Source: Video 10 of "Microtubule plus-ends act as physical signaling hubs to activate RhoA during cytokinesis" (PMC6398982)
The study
The authors film dividing Drosophila S2 cells, flattened on concanavalin A-coated glass, by live TIRF microscopy, which shows mainly the part of the cell close to the coverslip. They follow fluorescently tagged cytokinesis regulators and microtubules, and test which proteins and kinase activities matter.

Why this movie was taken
It is one of the drug wash-in experiments. One S2 cell expresses Polo-EGFP (greyscale), which reports where Polo kinase is; microtubules are not separately labelled. During imaging, after anaphase onset, the medium is exchanged for medium with Binucleine 2 (40 µM in the methods), an inhibitor of Drosophila Aurora B kinase. The caption places the addition between 03:15 and 04:35, and a label in the frames reads "+ Binucleine 2". Single panel; frames about 15 s apart; printed clock in min:s, from 00:00 to 18:22. In the matching figure zero is anaphase onset; the caption does not say so for the movie. Scale bar 5 µm.

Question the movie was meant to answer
Does the distribution of Polo-EGFP depend on Aurora B activity, and if it changes after the inhibitor is added, where and how soon?

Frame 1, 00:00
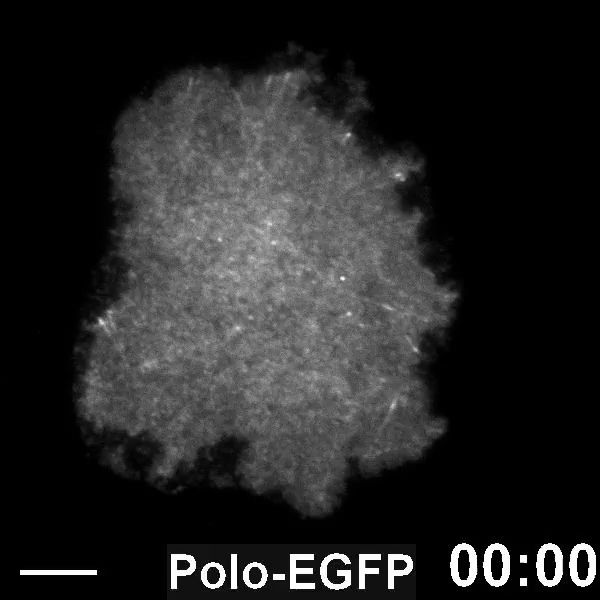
Cytokinesis in this S2 cell depends on the anaphase spindle telling the cortex where to build a contractile ring. Polo kinase is one of the messengers. In other work it sits on centrosomes and kinetochores before anaphase, then moves to midzone microtubules, where it promotes the centralspindlin–Pebble (RhoGEF) interaction that activates Rho1, and Rho1 drives actin and myosin assembly. Aurora B, in the chromosomal passenger complex, also moves from centromeres to the midzone and equatorial cortex. Washing in Binucleine 2 after anaphase onset asks whether Polo needs continuing Aurora B activity to hold its position, separately from any need in earlier mitosis.

At this moment, before the drug, Polo is only beginning to find cortical sites: Polo-EGFP is spread almost evenly over the adherent surface, probably as a largely cytoplasmic pool, with no equatorial band. About ten small foci already stand out along the margin, the clearest on the left flank and upper right, with short streaks beside some and a few puncta near the middle. They may be Polo on microtubule ends close to the membrane, but without a tubulin label, membrane folds or ruffles are also possible. The cell is still broadly spread, and its irregular edge shows no clear furrow. This fits a cell at or near anaphase onset, although TIRF leaves the chromosomes and most of the spindle out of view, so the frame cannot stage it alone.

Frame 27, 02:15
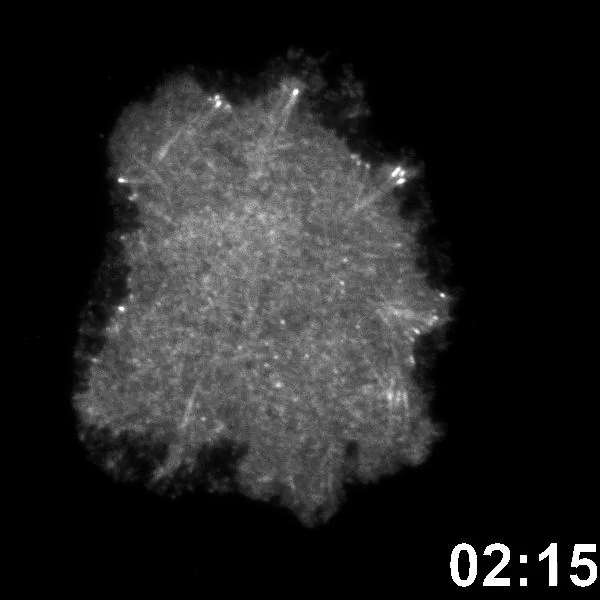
Before the drug arrives, Polo loads quickly onto discrete sites at the cell margin, probably the plus ends of astral microtubules reaching the cortex. The left-flank focus is already intense at 00:15, the upper and lower-left ones follow by 00:30, and by 00:45 the number of intense foci has roughly tripled and levels off. Several cap a fainter Polo-EGFP line that runs inward, as expected for kinase concentrated at a microtubule tip and more thinly along its shaft. This makes microtubules likelier than the membrane folds I allowed for earlier.

Individual sites last for one to two minutes and then turn over. The upper foci persist throughout, whereas the brightest one on the left flank and the one on the lower-left bundle both hold until 02:00 and are largely lost by 02:15. Polo is therefore gained and lost locally, perhaps through microtubule turnover or unbinding. Falling Cdk1 activity in anaphase probably permits this loading.

The foci still lie around much of the perimeter, without a clear equatorial band or furrow, so Polo has reached the cortex but has not visibly selected a division plane. These tips are the pre-drug baseline for testing Aurora B dependence.

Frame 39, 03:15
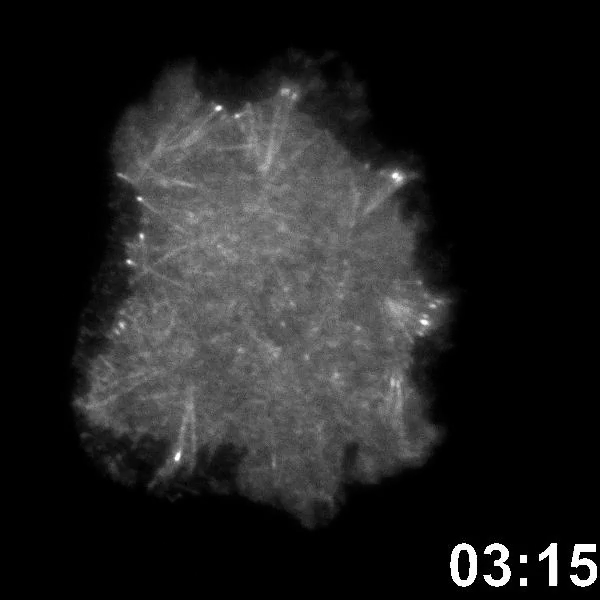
Polo is now spread along much more of the microtubule network, while its enrichment at tips near the cortex continues. From about 02:45, Polo-EGFP lines become more numerous and continuous, especially in the upper left of the cell, where several run inward from marginal foci. Either more kinase is binding the shafts, or more microtubules have grown into the thin TIRF layer; without a tubulin label these cannot be separated.

The tips keep turning over. The lower-left bundle, which lost its focus at 02:15, regains it by 02:45 and keeps it to 03:15, so one cortical site can be emptied and refilled within half a minute. Foci appear along the left flank, while the upper foci break into smaller spots and the uppermost dims. Some bundles fan outward, so several microtubules probably deliver Polo to the same stretch of cortex.

The upper margin between the foci has drawn inward by nearly 1 µm since 00:00, while the flanks have hardly moved. In other cells of this study, myosin gathers and the membrane indents where Polo-bearing tips touch it, so this is probably local contraction, although no Rho1 or myosin is labelled here.

Foci still occupy several separate parts of the margin, with no clear equatorial band or furrow. The caption's drug window only opens now, so all this arose before Aurora B inhibition, and both tip and shaft Polo serve as the baseline.

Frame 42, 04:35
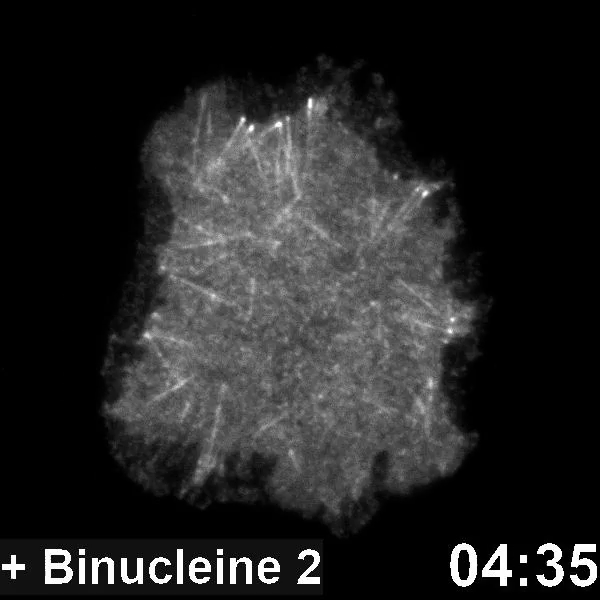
In the first frame after Binucleine 2 was added, Polo is still on the microtubules and still at their tips, so up to 80 s of drug exposure has not stripped it off. Intense marginal foci are about as numerous as at 03:15. At the upper margin, several tips remain bright, each capping a Polo-EGFP line, and the right-hand tips are only slightly dimmer. Polo also lines discrete, straight shafts deeper in the cell, including ones crossing the left half that were fainter or absent at 03:15.

Tip enrichment has been lost at only some sites. The bright focus on the lower-left bundle has gone although its shaft persists, and some of the left-flank foci are missing. This could be Polo starting to lose its hold as Aurora B activity falls, but the lower-left site also emptied and refilled before the drug. The medium exchange shifted the cell and perhaps the focus, which could alter brightness too.

There is still no equatorial band or furrow. A drug effect would need loss across most tips without replacement.

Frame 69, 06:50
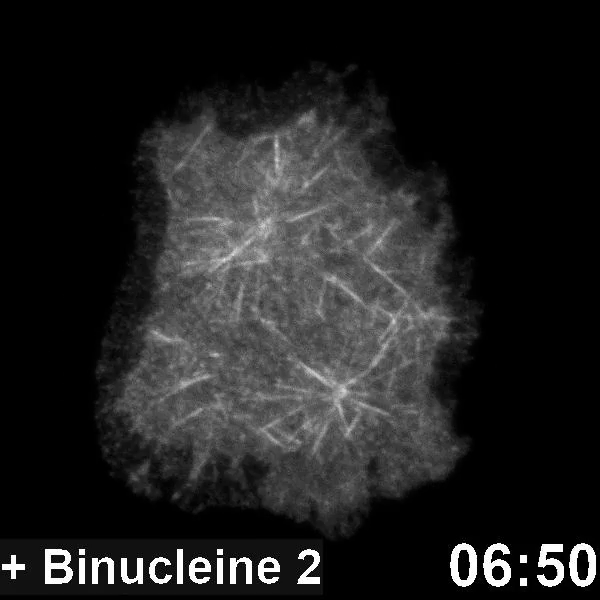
Polo is losing its tip sites while staying on microtubules, which meets the test set at 04:35: loss across most tips without replacement. Roughly half the intense foci go by 05:05, one or two remain at 06:05, and none is left at 06:50. The order is uneven. The upper-right focus fades by 04:50, the upper foci from 05:35 to 06:05, and the right-flank cluster by 06:20. One left-flank tip bucks the trend, brightening until 05:35–05:50, then dimming to a dull streak by 06:50. In an untreated Polo-EGFP cell of the same study, tips also empty at the poles, but over several minutes and with a few bright ones kept.

A general loss of microtubules cannot explain this, because Polo still lines many shafts, now deep in the cell. Aurora B activity is probably needed to keep Polo concentrated at tips but not for its lattice binding, although faster normal pruning of polar tips could contribute. The upper margin, drawn inward until about 05:20, holds its position to 06:05 as its foci empty, as expected if local contraction depends on those tips.

From about 06:05 shafts radiate from a lower-right hub, with a second, looser one in the upper centre; these are probably the two spindle-pole asters, close to the coverslip. If so, the late left-flank tip lay near the equator, where Polo would normally persist. No furrow is visible.

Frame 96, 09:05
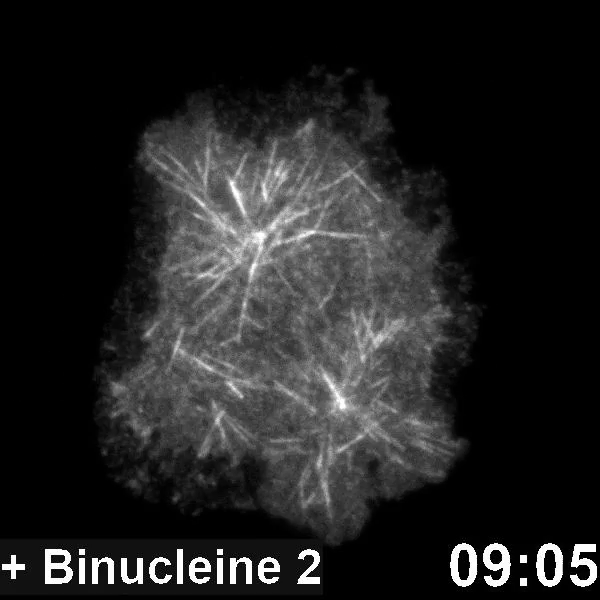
Polo now decorates two spindle-pole asters along their shafts, and intense tips have not returned around the margin, so the tip loss is lasting. The lower hub stays focused and brightens by 07:50. The upper one, diffuse until then, tightens into a clear focus by 08:35, supporting the earlier reading of two poles; bright hubs fit centrosomal Polo plus converging microtubules. Radial shafts grow denser and rearrange between frames, so Polo rides a dynamic array, but their outer ends lack the intense foci seen before the drug.

The growing lattice signal is probably normal mitotic exit and not a drug effect. An untreated Polo-EGFP cell of the same study builds similar Polo-lined asters over the same minutes, and in other work Map205-dependent binding of Polo to microtubules strengthens as cells leave mitosis (PMC11682627). Aurora B phosphorylation of Polo's activation loop promotes its release from Map205 (PMC11682627), so the inhibitor might add to this retention, but the movie cannot show that. Asters settling into the TIRF layer could also raise shaft signal.

Shafts reach the flanks between the asters, yet no equatorial Polo band or furrow forms: microtubule contact alone is not marking a division plane.

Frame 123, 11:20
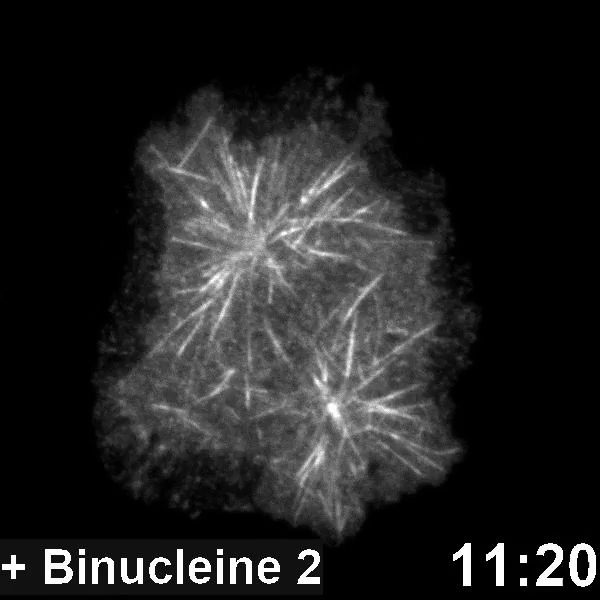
Polo has settled into its lattice-bound state, and the asters it decorates keep remodelling without producing an equatorial signal. Most Polo-EGFP shafts are replaced or reoriented within 15–30 s, so new microtubules probably acquire Polo along their length as they grow. One long shaft from the upper aster extends past the midzone by 10:35 and is still there at 10:50, yet carries no bright cap. By 11:20 shafts from both asters approach the right flank, and their ends also lack intense foci. This repeated contact without tip loading makes a mere shortage of microtubules at the cortex an unlikely explanation.

A lower-left bundle detached from either hub lasts until about 10:35, then breaks into short pieces, so bundling does not restore a lasting Polo-marked site either. The poles stay about equally far apart, arguing against continued spindle elongation. The upper hub is diffuse again at 11:20, perhaps because its centrosome moved deeper, out of the TIRF layer. No furrow forms, about seven minutes into treatment.

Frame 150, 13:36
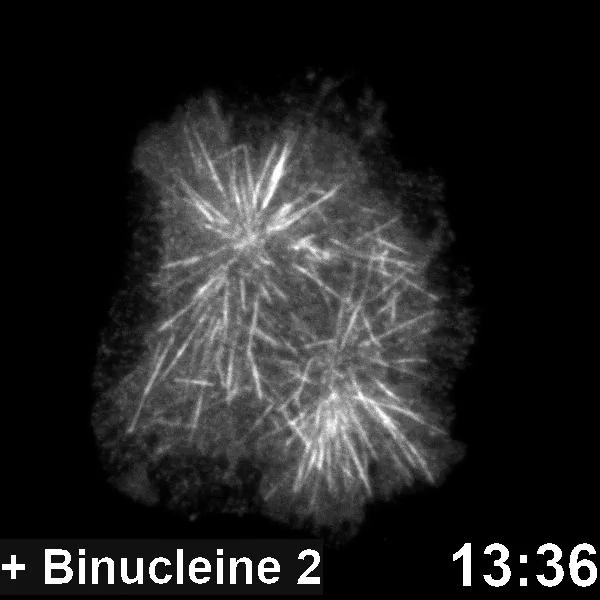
The two spindle poles begin to move together while Polo stays on the microtubule lattice, about nine minutes into Aurora B inhibition. The aster centres, about 12 µm apart until 12:05, are about 10 µm apart by 13:06–13:36, mainly because the lower centre shifts toward the upper one. Its hub keeps a small bright focus to 13:06 and loses it by 13:36, probably as the centrosome moves inward and deeper, so tilting of the spindle could account for part of the approach. In an untreated Polo-EGFP cell of the same study, with a strong midzone, the poles stay 12–14 µm apart for nearly half an hour.

The asters also grow into each other's territory. Polo-EGFP shafts from both cross on the right flank from about 11:50 and form a loose mesh there by 13:36, while a long fan from the upper aster reaches toward the lower-left margin. Where the arrays meet, shafts cross at wide angles instead of aligning into bundles with shared bright Polo bands. In other work, Aurora B promotes centralspindlin clustering, which helps bundle and mark antiparallel overlaps, so its loss could explain this disorder, though TIRF would miss a midzone deeper in the cell. Shafts reaching the flanks still lack bright caps, so greater microtubule density has not restored tip loading. No furrow appears.

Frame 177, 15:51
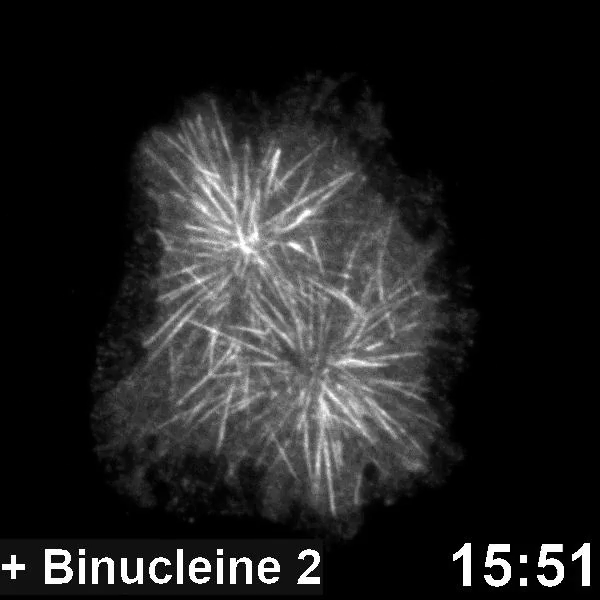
Polo stays on the lattice about 11 minutes into Aurora B inhibition, while the lower aster changes from a one-sided fan into a full radial array. At 13:36 its shafts point mostly toward the lower margin. Shafts toward the left flank strengthen from 14:36, and by 15:51 they radiate on all sides. Its centre stays dim, as expected if the centrosome sits above the TIRF layer and its microtubules descend to the coverslip. The upper hub sharpens by 15:51. The two centres continue to approach, from about 10 µm to just under 9 µm apart, with the lower one moving more, so the spindle is probably relaxing or its poles are tilting upward.

The upper aster's long lower-left fan shortens by about 14:21–15:06, and the lower aster's shafts fill much of that region. Shafts also occupy the space between the poles, but no shared Polo band marks their overlap. Brief bright segments, such as one beside the lower centre from 14:36 to 15:21, look like transient bundles rather than restored cortical tips. No furrow forms.

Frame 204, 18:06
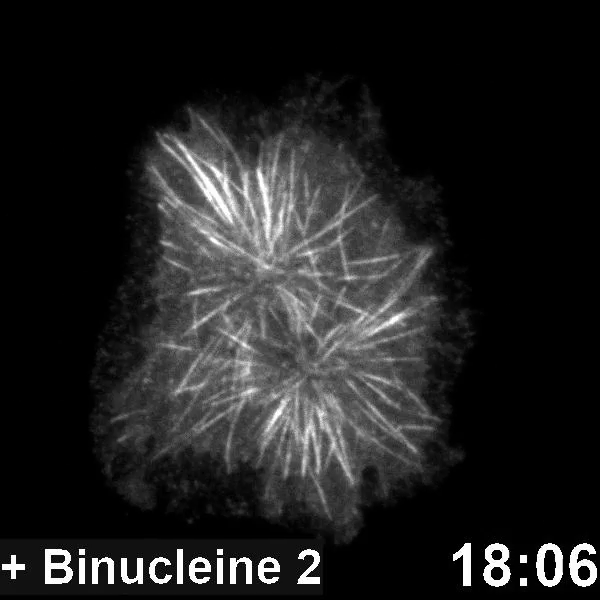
Polo remains lattice-bound nearly 14 minutes into Aurora B inhibition, as the two asters draw closer still. The upper centre now does most of the moving, toward the nearly stationary lower one, shortening their separation by roughly a fifth to about 7 µm, and its hub dims from 17:51. With no stable midzone bundles visible to hold the poles apart, the spindle is probably collapsing inward, though tilting of its axis could look similar.

The upper aster also becomes lopsided: shafts toward the upper-left margin gather into a bright, nearly parallel bundle by 16:51 that persists to 18:06, while those toward the left flank thin out. Even this lasting bundle carries Polo along its length without an intense cap. On the right flank, shafts converge near the margin by 18:06, again without a focus.

The tip loss that followed the drug, complete within about three and a half minutes of its addition, has thus not reversed, and no equatorial Polo band or furrow has formed. An untreated Polo-EGFP cell loses most tips more slowly, so this supports a continuing need for Aurora B, although one treated cell cannot exclude an unusually early normal pruning.

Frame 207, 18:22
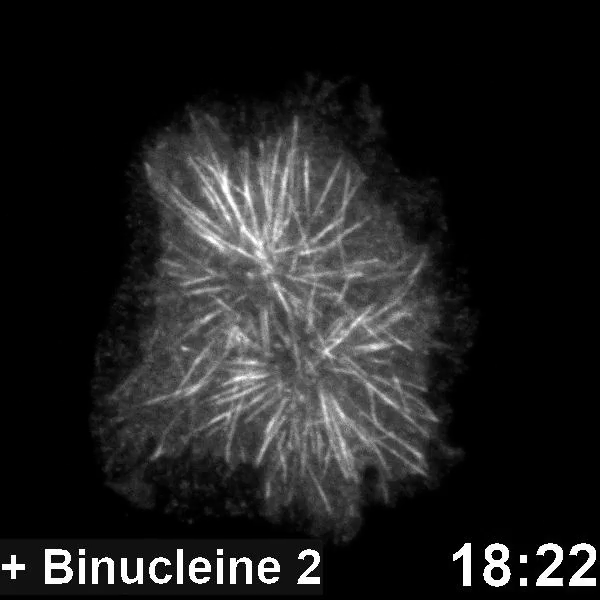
Polo remains on a fast-remodelling microtubule lattice as the movie ends, about 14 minutes after the inhibitor was added. In 16 s the upper aster's bright upper-left bundle dims and loosens into separate shafts that run back to the hub, and some of its outermost stretch at the margin is lost. That bundle lasted over a minute but was not stable. The upper hub sharpens again, and shafts left of the lower centre strengthen. Such quick exchange fits continuing microtubule turnover, although small movements in and out of the TIRF layer would add to it. The two centres stay about 7 µm apart.

A few shafts span the gap between the asters without a shared Polo band, and none of the shafts reaching the margin regains a cap like those before the drug. Polo's tip enrichment thus probably depends on Aurora B, with most tips emptied about 1.5–3 minutes after addition and the last by about 3.5 minutes. Its lattice binding does not depend on Aurora B in the same way. No furrow has formed.

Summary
Polo kinase rides anaphase microtubules and can concentrate at their cortical tips, where, from other work, it helps activate Rho1 for furrowing. At 00:00 Polo-EGFP is mostly diffuse, with about ten small marginal foci. From 00:15 it loads onto intense foci around the margin, many capping a fainter Polo line, probably a microtubule with its plus end at the cortex. It also spreads along shafts before the drug, and the upper margin between foci draws inward by nearly 1 µm, probably by local contraction.

At 04:35, in the first frame after Binucleine 2 addition, intense tips are as numerous as before. About half go by 05:05, one or two remain at 06:05, and the last prominent left-flank tip, brightest at 05:35–05:50, fades by 06:50. Polo stays on shafts, which by 09:05 form two asters, presumably around the spindle poles. From about 12:30 the asters interpenetrate and their centres approach, from about 12 µm to 7 µm apart by the end.

Tip enrichment is therefore lost while lattice decoration grows, and intense marginal tips have not returned by 18:22. No equatorial band or furrow appears, although TIRF could miss structures deeper in the cell.

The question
Largely answered for the tips. Polo's tip enrichment is lost after Aurora B inhibition, whereas its microtubule lattice association persists. Loss occurs at the cell margin, unevenly, between 04:50 and 06:50; most tips are empty by 06:05, roughly 1.5–3 minutes after addition, given the uncertain addition time. The comparison of 04:35 with 06:50 shows it best; 15:51 and 18:22 show shafts reaching the margin without bright caps, so missing microtubules are an unlikely cause.

Companion movies help with cause. In an untreated Polo-EGFP cell, tips also thin out, but over several minutes, with a few intense ones left to about 13 minutes. After a similar wash-in of the Polo inhibitor BI 2536, Polo foci remain at the margin ten minutes later, so medium exchange alone is an unlikely cause. Binucleine 2 also clears MKLP1-EGFP from tips within minutes, while a central band stays. Still, this is one cell, without a solvent control, tubulin label or washout, and off-target inhibition is possible. Because no equatorial Polo band was visible before the drug, the movie cannot show whether Aurora B maintains one.

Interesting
1. Lattice Polo increases as tip Polo disappears, but the two are probably separate. Untreated cells gain lattice Polo at a similar pace, as Map205 binding strengthens during mitotic exit (PMC11682627). Centralspindlin leaves the tips too, so loss of the whole tip assembly is likelier than capture of Polo by the lattice. Moderate confidence. Test: image Polo, MKLP1 and tubulin together, and add Binucleine 2 after Map205 depletion.

2. The aster centres approach each other by about 40% from about 12:30, and their shafts cross without a shared bright Polo band. Poles in the untreated cell, with a strong midzone, stay 12–14 µm apart. Midzone bundles may be too weak here to keep the poles apart. Moderate confidence, since tilting would also shorten the apparent distance. Test: three-dimensional imaging of centrosomes, tubulin and centralspindlin, with solvent controls.

3. Some shafts form forks and outward-opening fans away from the hubs, as at 09:05 on the lower left and above the lower hub. New microtubules may branch from existing ones: the study describes satellite arrays arising away from the asters, and Drosophila augmin recruits nucleators to existing microtubules (PMC6959987). Chance crossings or bundle splaying are alternatives. Low confidence. Test: faster imaging of EB1, tubulin and γ-tubulin, with augmin depletion.

